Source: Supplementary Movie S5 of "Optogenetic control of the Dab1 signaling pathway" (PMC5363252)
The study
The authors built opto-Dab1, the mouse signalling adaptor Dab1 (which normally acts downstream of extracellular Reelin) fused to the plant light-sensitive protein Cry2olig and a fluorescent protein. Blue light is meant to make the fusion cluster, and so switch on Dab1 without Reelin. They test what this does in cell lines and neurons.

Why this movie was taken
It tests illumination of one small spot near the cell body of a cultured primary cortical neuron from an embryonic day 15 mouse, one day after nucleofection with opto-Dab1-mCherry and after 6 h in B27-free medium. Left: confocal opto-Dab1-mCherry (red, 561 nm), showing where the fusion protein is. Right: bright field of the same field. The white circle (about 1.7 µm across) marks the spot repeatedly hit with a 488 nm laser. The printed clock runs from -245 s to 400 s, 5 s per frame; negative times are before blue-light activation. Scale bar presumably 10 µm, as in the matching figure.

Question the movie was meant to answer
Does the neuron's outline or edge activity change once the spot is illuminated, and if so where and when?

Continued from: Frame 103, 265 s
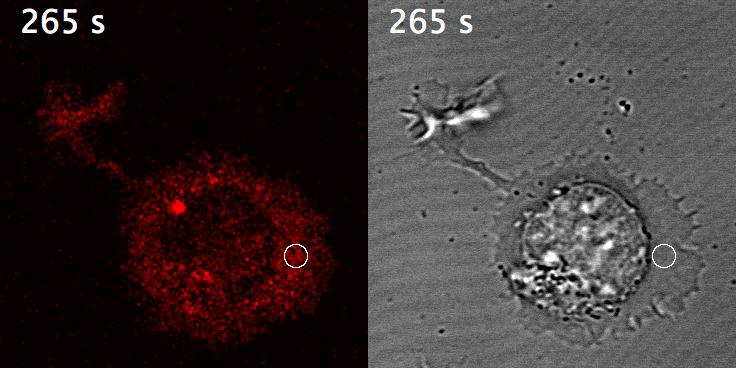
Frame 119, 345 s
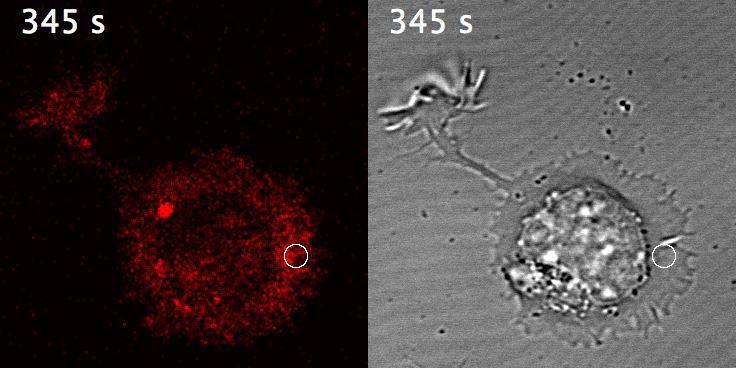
The soma now raises its first prominent fold directly beside the illuminated spot, a real change in local edge activity. The short ridge at the margin is clear by 270 s, forks into a V by about 285 s, thickens and moves inward to the spot by 305 to 330 s, then forms one straight ridge by 345 s. Inward movement is what actin retrograde flow would give. Nothing comparable rose here in the dark. Local Dab1 signalling to actin could explain it, though spontaneous ruffling and laser effects remain possible.

The lamella meanwhile draws in by about 0.8 to 1 µm, so half of the earlier gain is lost, and thin spikes stand out along the margin from about 290 s. Opto-Dab1 leaves the thin outer lamella but becomes denser round the spot, reaching nearly twice its dark level. Continued capture of light-made oligomers would fit, helped by cytoplasm thickening as the edge folds back; no stable puncta form.

The larger perinuclear opto-Dab1 body shifts about 1 µm outward, and the neurite point returns more than 2 µm toward the growth cone between 270 and 285 s, reversing its earlier direction, as a motor-driven organelle might. The growth cone fans its ridge into ribs, spreads a far veil, then folds it again, as in the dark.

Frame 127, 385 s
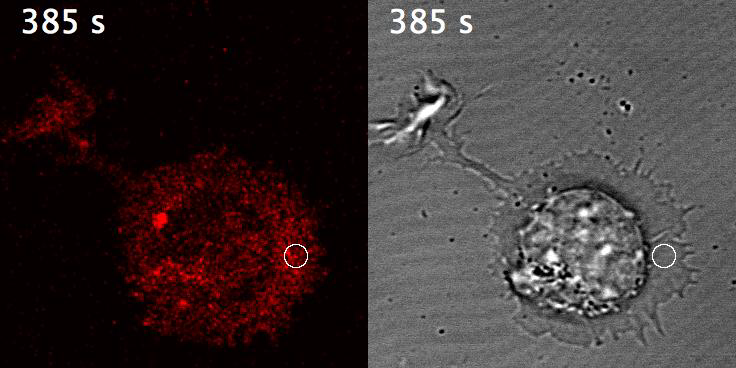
The soma's fold beside the illuminated spot proves short-lived. It leans in toward the nucleus at 350 s, then flattens into a faint oblique line by about 360 s, as a ruffle does when its actin disassembles or it sinks back onto the lamella; that line lingers between nucleus and margin. The thin spikes already standing along the margin now dominate: by 370 to 385 s several are longer and more distinct there and below, with notched membrane between them. Filopodial growth could produce these, as could fibres exposed by slight retraction of the veil. The margin stays about 1 µm beyond its dark position without renewed net spreading. Edge activity therefore continues near the spot, which fits local signalling but does not prove it.

Opto-Dab1 remains concentrated round the spot, at 1.7 to 1.9 times its dark level. A few brighter specks appear inside the spot at 380 s, but they weaken within 5 s, so they are not stable clusters. The perinuclear body moves about 0.6 µm toward the granules by 360 s, then stays, retracing part of its earlier path.

The growth cone packs its ribs into one thick oblique ridge by 370 s and opto-Dab1 narrows with it, repeating the contraction seen in the dark.

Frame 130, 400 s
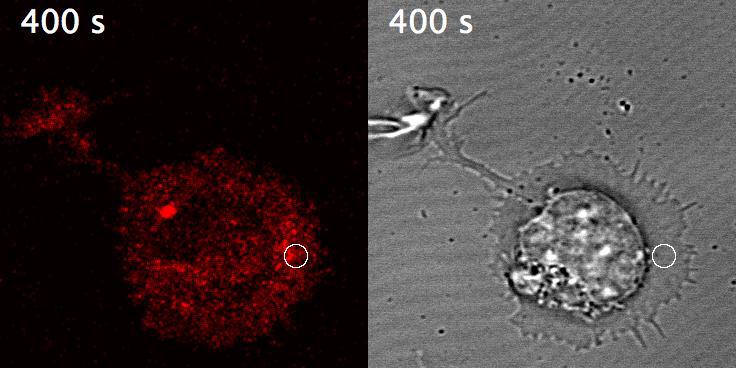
The soma's edge beside the illuminated spot stays spiky to the end and holds about 1 µm beyond its dark position, with no further advance of the membrane between the spikes. Opto-Dab1 is patchily denser round the spot at 395 to 400 s, with short streaks on its nuclear side. It is now nearly twice its dark level there, while the neurite-side cytoplasm has lost almost a fifth, and this imbalance has grown since about 40 s. Recruitment of light-made oligomers is therefore much likelier than thick cytoplasm alone, even though single clusters are not resolved.

Opto-Dab1's perinuclear body moves about 0.8 µm along the nuclear border away from the granules, reversing again as motor-driven membrane might. The growth cone curls its far fold into a loop and a straight soma-side spike becomes prominent, as in the dark.

Overall, opto-Dab1 gathered at the spot from about 40 s, the soma's lamella advanced there from about 60 s to a peak of 2 µm near 250 s, then raised a fold from about 270 s and withdrew halfway. This order, place and persistence fit local Dab1 signalling to actin, but one cell without its own light-only control cannot prove it.

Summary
Reelin normally clusters its receptors, so that Src-family kinases phosphorylate bound Dab1, which then signals to actin through adaptors such as Crk and Nck. Opto-Dab1 should replace Reelin by oligomerising in blue light. This movie shows only opto-Dab1 and cell shape; phosphorylation and actin are unseen.

In the dark (−245 to 0 s), the growth cone already cycled between gathering ruffles and spreading veils, and by −160 s a sheet formed between neurite and soma. The soma's margin beside the future spot held still to about 0.1 µm. Opto-Dab1 was mostly cytoplasmic, with a perinuclear patch that began to divide by about −85 s.

After illumination, opto-Dab1 built up around the spot from about 40 s, reaching nearly twice its dark level by 400 s, while the cytoplasm on the neurite side lost almost a fifth and the soma's total hardly changed. The lamella beside the spot advanced from about 60 s to a peak of roughly 2 µm at 245 to 265 s. A fold rose there from about 270 s, moved inward and flattened by 360 s, as the lamella withdrew about halfway. Spikes remained at 400 s. The growth cone kept cycling throughout.

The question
Yes for this cell: outline and edge activity both change beside the illuminated spot. The margin is flat from −245 to 50 s, lies about 0.6 to 1 µm farther out by 150 s, 1.5 µm by 220 s and 2 µm at 250 s, without gain on the granule side. The frames from 270 to 345 s show the fold, and those from 370 to 400 s the spikes and incomplete withdrawal. Opto-Dab1 gathers there about 20 s before the margin moves, so place and order fit local Dab1 signalling. In the same study's movie S3, the opto-Dab1-5F mutant gathers four- to five-fold at an illuminated spot in a COS7 cell while the nearby edge stays put, so light and gathering alone did not move that edge. Movie S6 shows a comparable build-up with new protrusion on a neurite. The cause remains inferred: this neuron has no control of its own, and spontaneous spreading cannot be ruled out. The growth cone's changes are not evidence of a response; its jump between 0 and 5 s probably spans an unrecorded pause, because bright-field contrast also changes there.

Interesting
1. The cell redistributes opto-Dab1 toward the spot without visible puncta. Small oligomers may be trapped on membrane or diffuse slowly. Confident of the redistribution, unsure of the mechanism. Test: photobleaching recovery at the spot, a co-expressed inert fluorescent volume marker, and a membrane marker.

2. Opto-Dab1's perinuclear patch becomes separate bodies, one travelling about 5 µm along the nuclear border toward the neurite between 55 and 175 s. It may mark Golgi or endosomes. In cortical explants, Reelin restored Golgi organisation in Reelin-deficient mutants but not in scrambler (Dab1) mutants, within four hours (PMC3466444), far more slowly than here. Because division began in the dark, light dependence is doubtful. Test: live Golgi and endosome markers, nocodazole, and longer dark controls.

3. The nuclear region brightens by about half in opto-Dab1, which bleaching cannot explain. Cytoplasm above or beneath the nucleus coming into view as the cell or focus shifts is likeliest; entry is possible, since Cry2olig alone can gather at nuclear sites in light (PMC5482817), but no nuclear foci appear here. Low confidence. Test: z-stacks with a nuclear marker and export inhibition.

4. The soma's edge first spreads, then folds, withdraws and leaves spikes although opto-Dab1 stays concentrated. Protrusive signalling might be followed by contraction or adaptation. Confident of the sequence, not its cause. Test: actin and myosin II reporters, and opto-Dab1-5F or Cry2olig-only neurons.

